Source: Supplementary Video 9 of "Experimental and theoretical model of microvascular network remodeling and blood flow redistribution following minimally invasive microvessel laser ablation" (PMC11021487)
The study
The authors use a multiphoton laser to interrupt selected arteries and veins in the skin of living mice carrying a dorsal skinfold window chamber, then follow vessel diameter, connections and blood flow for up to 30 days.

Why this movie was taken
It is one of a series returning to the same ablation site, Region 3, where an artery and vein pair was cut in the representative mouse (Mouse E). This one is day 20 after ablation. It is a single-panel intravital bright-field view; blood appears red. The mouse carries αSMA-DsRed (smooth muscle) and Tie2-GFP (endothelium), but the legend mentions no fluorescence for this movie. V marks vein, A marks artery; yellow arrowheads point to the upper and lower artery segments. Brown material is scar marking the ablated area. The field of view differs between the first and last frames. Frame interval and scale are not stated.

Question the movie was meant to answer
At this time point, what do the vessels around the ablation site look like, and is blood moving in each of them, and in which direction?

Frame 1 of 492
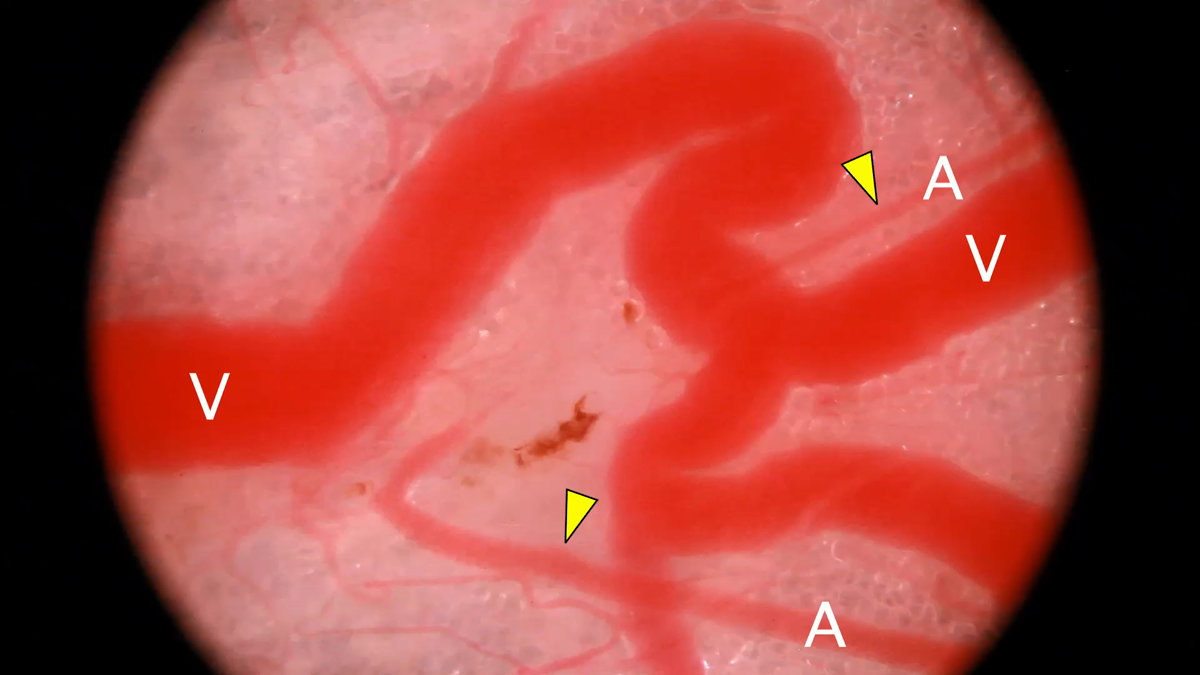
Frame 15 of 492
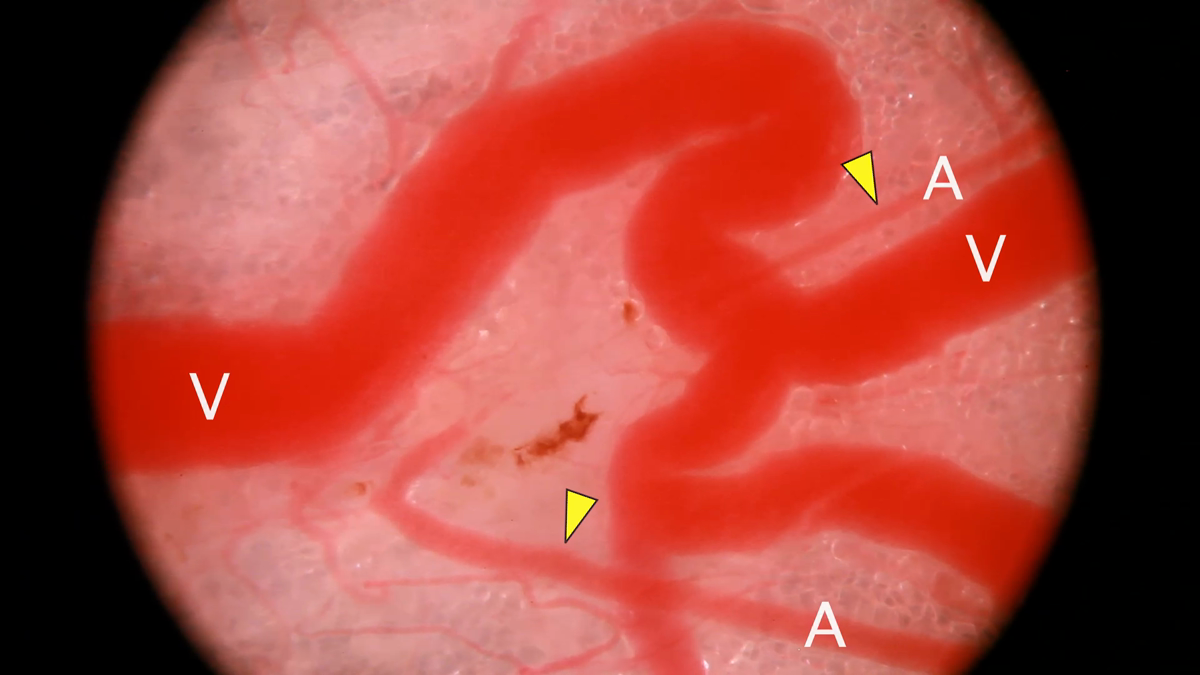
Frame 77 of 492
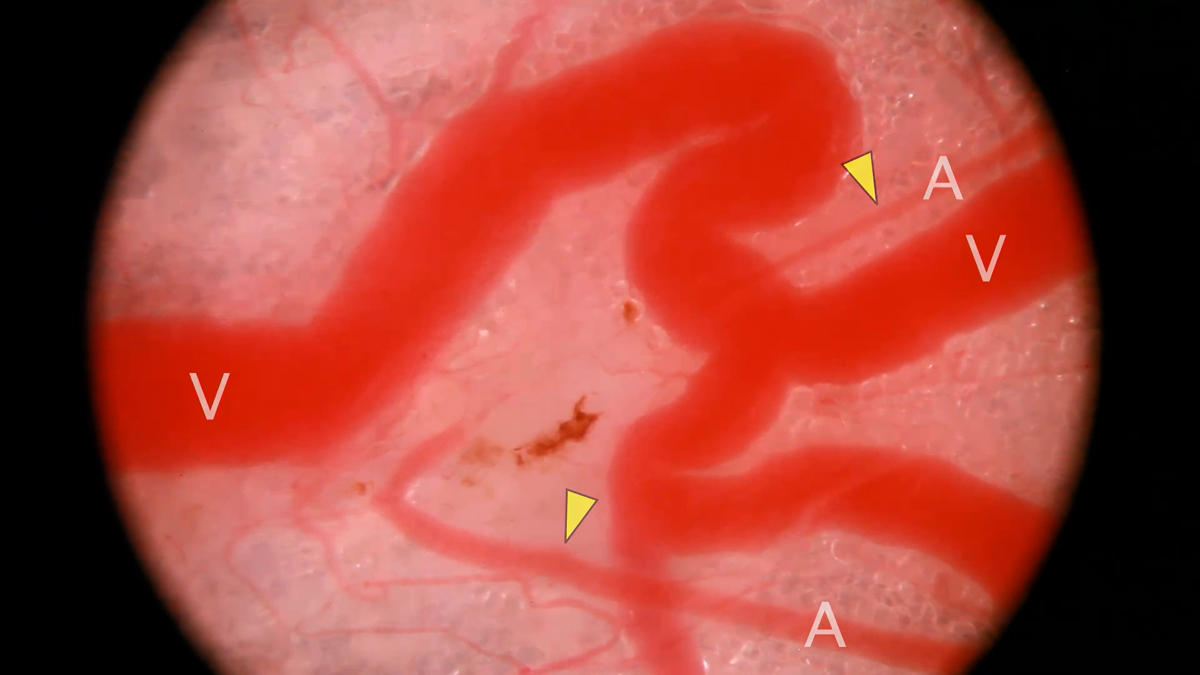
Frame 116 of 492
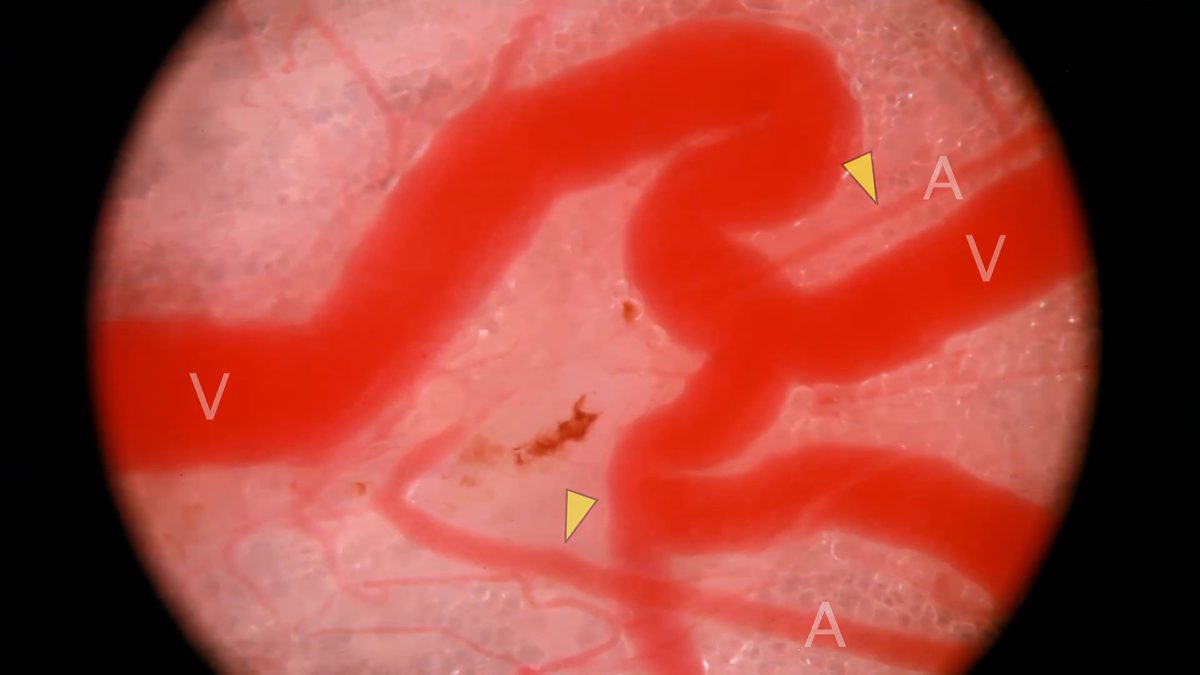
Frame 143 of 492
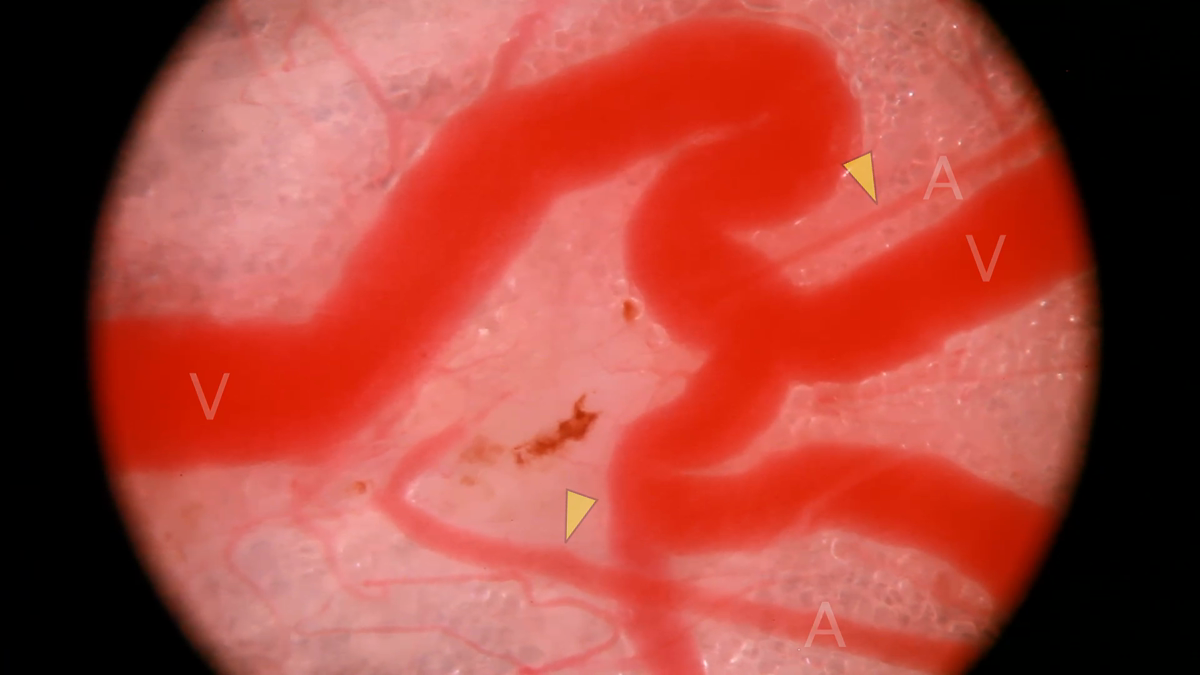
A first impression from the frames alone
The supposed drainage venule could be the remnant of the original parent artery, perfused backward. Seen: the lower artery runs toward a hook that ends close to this slender vessel. The notes record cells in the slender vessel moving away from the wound, parallel to the near-side vein's outflow. They call it a drain. Established: skin arteries commonly run beside veins, and the segment beyond a cut can be filled backward by collaterals. Inference: the summary says the legend calls flow in both labelled arteries reversed. If so, they were probably two daughter branches that once received blood from a parent artery on the near side, rather than the two stumps of one straight artery. The field has no labelled artery beside the near-side vein, so this slender vessel sits where that parent might be expected. It could be a shrunken arterial stump fed through the hook, which would make it an arterial bypass missed because of its small calibre. It could equally be an ordinary venule.

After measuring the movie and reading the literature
Thin wound-side vessel is probably a draining venule
A thin vessel beside a rebuilt mouse skin vein was suggested to be the leftover feeding artery running backward, but blood in it runs away from the wound and the real parent artery lay elsewhere, so it is more likely a small drain, although its junction with the vein could not be shown.

Untested first: the thin vessel's junction with the vein could not be shown, no pre-ablation movie exists to follow it, and there is no sharp muscle-coat stack of it. Everything below concerns one vessel in one mouse.

The first reader proposed that a thin vessel beside the near-side vein is the shrunken parent artery, filled backward through the hook. The motion they noted is real. After registration, blood runs away from the wound at 3 of 3 points along its visible course on day 20 (z 7.7 to 15.8), while the same test finds the hook flowing the opposite way. Three tissue controls are near zero; a fourth, close to the hook, is strongly negative, which I attribute to spill-over without proof. Day 23 repeats the direction at 2 of 3 points. Day 30 does not detect it above tissue drift, and day 6 is uninformative because the test barely finds the hook there. So it repeats in 1 of 3 other movies.

The anatomical guess is half right. Pre-ablation images show one parent artery forking into the two labelled arteries, and the hook is that fork. But the parent ran below the vein and met the fork from the left. The thin vessel lies on the other side of the hook's upper limb, near the old vein trunk (by eye). On day 23 the hook has muscle signal on both walls; the thin vessel has one line, perhaps the vein's own. Its blood enters from the scar end, and day 14 OCT shows scar microvessels continuing along this margin.

Results against a simple venule: its flow signal disappears before the vein on both days, and on day 30 a fine vessel appears to touch the hook and head toward the vein-side cluster, with flow too weak to separate from drift. I therefore put a small draining venule at about 68%, a remnant of the cut vein at 14%, and the parent artery at 6%. Venous identity and origin remain inferred.

A leftward outflow from the hook apex is a better place to look for the parent's remnant. It is measured at the apex on 2 of 2 days, but along its course only on day 23, and its link to the vein is not shown. The source paper already reports sprouts at that artery end, small flow pathways and no reconnection. What is left as new is a flow direction in one unnamed microvessel. Interest is low.

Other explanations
1. Remnant of the cut main vein's stump, now a tributary: about 14%. For: near the old trunk; fuzzy stump at the vein's cut end on day 6. Against: not followed between days 6 and 20; day 6 flow test insensitive.
2. Microvascular arterial bypass carrying blood across the scar from the far artery end: about 9%. For: the text on Fig. 5b reports partial arterial reconnection. Against: the Video 3c legend says the capillaries do not appear to connect the artery ends; course along the vein margin.
3. Parent artery remnant fed backward through the hook (first reader): about 6%. For: the labelled arteries are two daughters of one near-side parent; day 30 fine vessel touching the hook. Against: parent position, scar-end inflow on day 20, no two-sided DsRed wall on day 23.
4. Drift or compression artefact in the flow direction: about 3%. For: one control failed (-1.34). Against: drift 0.2 px or less, three near-zero controls, hook of opposite sign.

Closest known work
Nearest: PMC11021487 (the source; opened). Same: parent fork, retrograde lower artery, scar microvessels, sprouts at the cut artery end, venous rerouting through small venules. Left as new: only a measured direction in one unnamed microvessel on 2 days.
PMC6045577 (opened, passages): wounded mouse cornea; sprouting, pruning, and mural cells heavy on arterioles but not venules. Same: using the coat to type remodeling vessels. Differs: cornea, no cut artery.
PMC3289672 and PMC3454326 (not opened; abstracts): dorsal skinfold venular and arteriolar remodeling; different question.
Five searches found no description of this vessel; openly licensed titles and abstracts only.

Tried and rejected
Rigid day 6 to day 20 alignment: not used, the scar sits differently relative to the hook. Whole-path lag correlation: dominated by static structure. Day 23 mid-vessel flow-map box: zero; the finer patch was weak. Day 30 movie (every second frame read): same-direction motion in tissue, and the hook's best shift lies at the search limit, so small vessels were not scored. Day 6 flow test: insensitive. Day 30 DsRed: only two frames at the file end, not used. Day 6 and day 30 GFP were viewed but did not resolve this vessel's wall.

